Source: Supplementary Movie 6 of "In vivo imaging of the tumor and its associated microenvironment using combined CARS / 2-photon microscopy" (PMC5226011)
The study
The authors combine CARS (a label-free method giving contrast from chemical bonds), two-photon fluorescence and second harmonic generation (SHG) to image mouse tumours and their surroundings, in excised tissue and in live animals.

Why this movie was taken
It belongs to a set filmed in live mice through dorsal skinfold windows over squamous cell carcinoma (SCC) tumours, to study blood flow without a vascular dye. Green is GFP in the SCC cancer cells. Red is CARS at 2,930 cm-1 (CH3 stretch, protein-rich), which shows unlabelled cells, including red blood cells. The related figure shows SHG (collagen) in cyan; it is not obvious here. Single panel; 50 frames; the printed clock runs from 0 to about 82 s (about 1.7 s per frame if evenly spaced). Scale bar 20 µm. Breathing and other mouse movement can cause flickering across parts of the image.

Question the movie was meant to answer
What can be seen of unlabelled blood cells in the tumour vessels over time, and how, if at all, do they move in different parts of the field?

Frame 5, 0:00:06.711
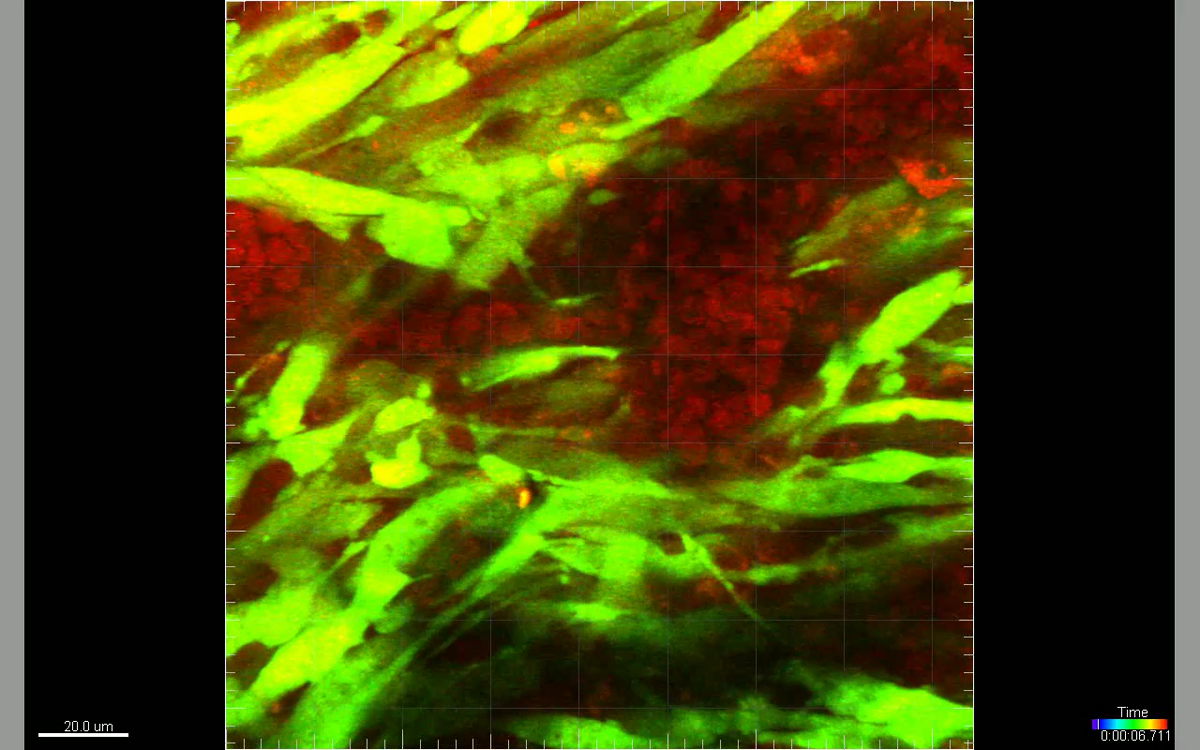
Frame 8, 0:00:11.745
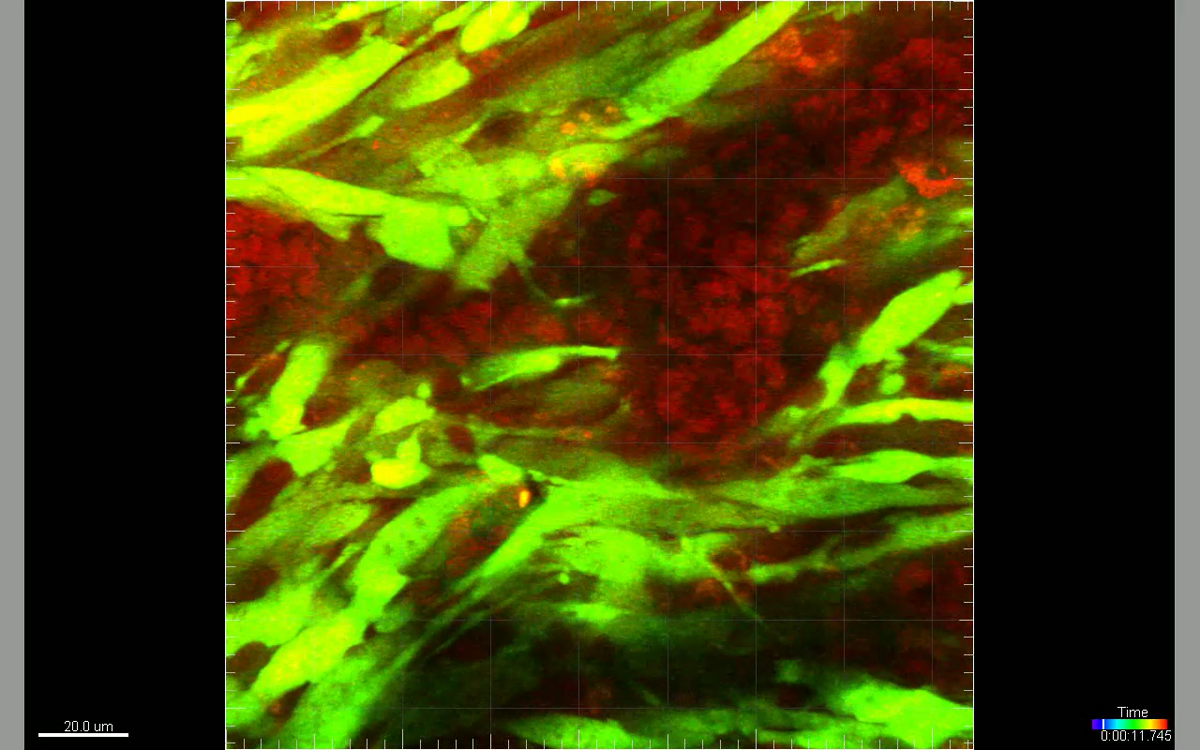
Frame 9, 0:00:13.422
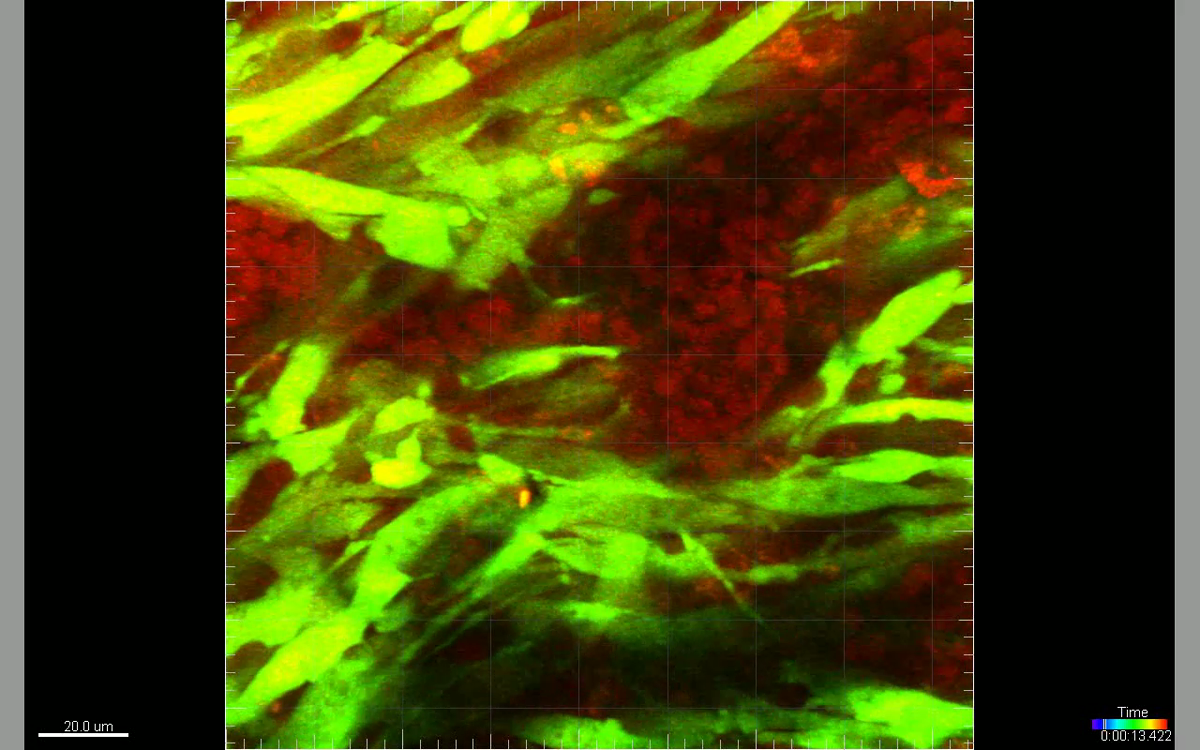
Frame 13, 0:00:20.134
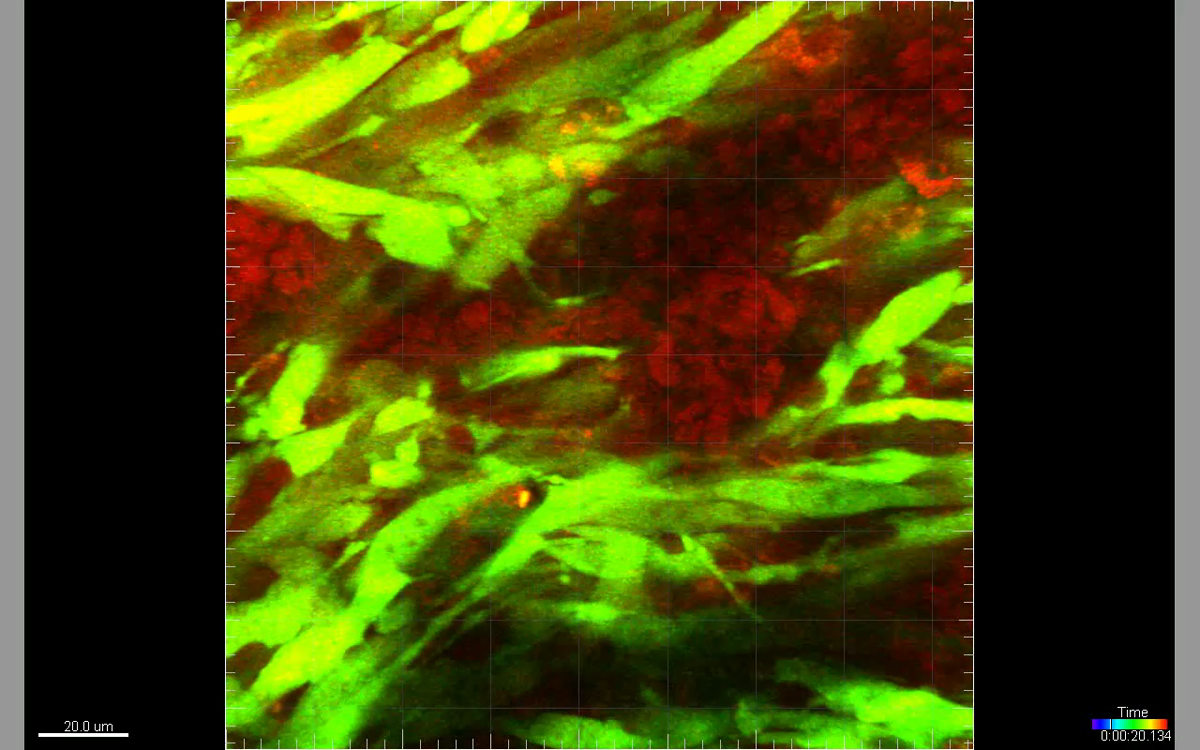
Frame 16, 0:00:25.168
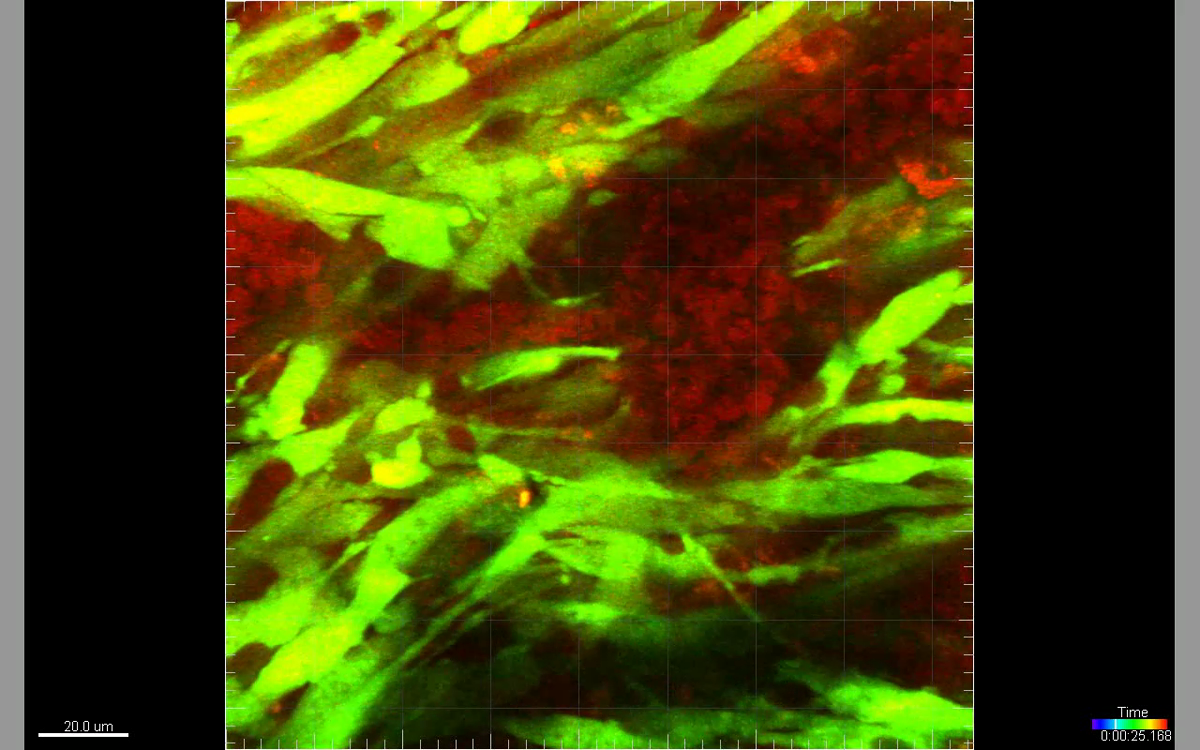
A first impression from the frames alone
Red cells travel as coarse clumps while the centre runs slower, then disperse as it speeds up. Around frames 12-13 (about 18-20 s) the packed red-cell mosaic coarsens into patches several cells wide, one at each side of the column, with darker gaps. The earlier measurements put the centre about a quarter slower at this time. The patches advance with the stream while bordering carcinoma cells hold still, and by frames 15-17 the mosaic is finer and the blood faster. Red cells are known to form reversible aggregates at low shear. A passing region of different haematocrit, or of different cell orientation, could look the same. Coarse texture also appears later without slowing (frames 24-25, 33, 42), which weakens the aggregation reading.

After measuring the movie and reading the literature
Brief red-cell clumping is not tied to slowing
Packed red blood cells in one tumour vessel look slightly patchier for about three frames during a small dip in flow, but even slower blood earlier in the film is not patchier and one of the two patches was already there before the dip, so the film does not show cells clumping because they slowed.

What failed comes first. The claim needs clumping to follow slowness, patches to form in the slow spell and break up after it, and cells in them to keep neighbours longer. The first fails in 1 of 2 slow spells: frames 1-6 hold the slowest blood, about 1.8 um/s, with ordinary texture, and none of 8 full-movie texture-speed tests is significant. The second fails for 1 of 2 patches: the right one can be followed back to frame 8, before the dip; the left one's origin is unknown. Break-up is not shown for either; both are followed to frames 17-18 as they fade. The third is mixed. Against frames of equal speed, frames 10-13 keep their pattern better over one and two steps but not over four. Frames 1-6, not coarse, do as well, and coarse patterns are easier to match, so this does not show adhesion; nor does it exclude it.

What is seen: a dense column of unlabelled red cells rises through a tumour vessel at 2.2-2.6 um/s after the first frames, in accord with about 2.5 in Figure 5b, which shows this field. In frames 11-13 the mosaic is coarser. Frame 12 is the most extreme of 50 in 8 of 8 measures, but by only about 12% in width. Speed falls about 14% and recovers. Patches travel with the stream while the carcinoma cells hold still.

I first thought that fixed bright zones caused the clumped look. Patterns do tend to peak in brightness at one place on each side (25 of 30 tracks right, 16 of 24 left), but the coarse texture survives correction for place. Shading therefore strengthens the look of the patches without explaining the excursion.

The best reading is a passing stretch of unevenly packed cells that coincided with one small dip. Its cause, whether local haematocrit, cell orientation or weak adhesion, is untested. Shear is below about 1 per second throughout (inferred), whereas published aggregate sizes change over several per second, so a 14% change is a poor switch. Video 5, denser and slower, has flat coarse/fine texture, although one undetrended correlation there runs the way aggregation predicts.

The nearest known aggregation work is in vitro (PMC5355999) or dextran-induced in rat venules (PMC4605724). The source paper mentions no clumping. All this concerns one vessel in one movie; what remains new is a small texture excursion without a supported mechanism.

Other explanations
1. Reversible aggregation switched by shear (about 7%). For: the coarse frames fall in a dip; higher short-lag persistence; Video 5 correlation. Against: frames 1-6; right patch before the dip; no full-movie texture-speed relation in 8 of 8 tests; shear is below about 1 per s throughout (inferred), while published aggregate sizes change over 2.5-11 per s and dextran-aggregated rat blood differs below 45 per s, so a 14% change should not switch it. 2. Stable aggregates irrespective of speed (about 8%). For: patches keep together over about 10 frames. Against: no longer lag-4 persistence, a weak test. 3. Fixed shading alone (about 4%). For: place-locked brightness peaks. Against: excursion survives all three place corrections. 4. Leukocytes or mixed groups at the margins (about 3%): size possible; no distinct contrast, no arrest. 5. Compression, focus or movement (about 3%): drift <=0.2 px; green sharpness vs texture rho 0.12, p=0.42; but red column sharpness does vary with texture, rho -0.35, p=0.012, and blocky coding is visible, so a small contribution remains possible.

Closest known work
Nearest opened: PMC5226011, same field and mean speed; it lacks time course and texture. PMC5355999 (opened, passages): human red-cell aggregates in an in-vitro T-junction, sized with and without aggregation and linked to shear; here there is no aggregation control, and the speed link fails. PMC4605724 (opened, passages): dextran-induced aggregation slows rat venular flow in vivo; network-level, not tumour, not cell-level. PMC2033835 (opened): red-cell flux in mouse tumours varies two-fold or more over an hour; same kind of flow unsteadiness, much larger and slower. PMC11480766 and PMC5937607: search abstracts only; uneven local haematocrit in microchannels and simulation. Left as new: only a measured 12% texture excursion and 14% speed dip in one vessel, with no supported mechanism. Searches found no cell-level report of this in tumour vessels, within a limited index.

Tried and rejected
My own first idea, that fixed bright spots cause the coarse look, was tested by dividing, subtracting and z-scoring by place: frame 12 stays coarsest in 6 of 6 corrected measures, so it was withdrawn as the cause. Cluster area by threshold: noisy, frame 12 ranks 45. Matching on raw red locks to static background; replaced by median-subtracted matching. Patch count at z>2 follows global brightness. Of seven time-shifted correlations without frames 1-6 one gave p=0.023, not significant after correction. Lag-1 persistence rises with slower speed, rho -0.47, p=0.001, and with texture, rho 0.36, p=0.013: consistent with neighbour retention, but also with easier matching of slow, coarse patterns, so not decisive. Not runnable: plasma dye, aggregation inhibitor, faster imaging. Videos 1 and 2 not opened (excised tissue by the text).

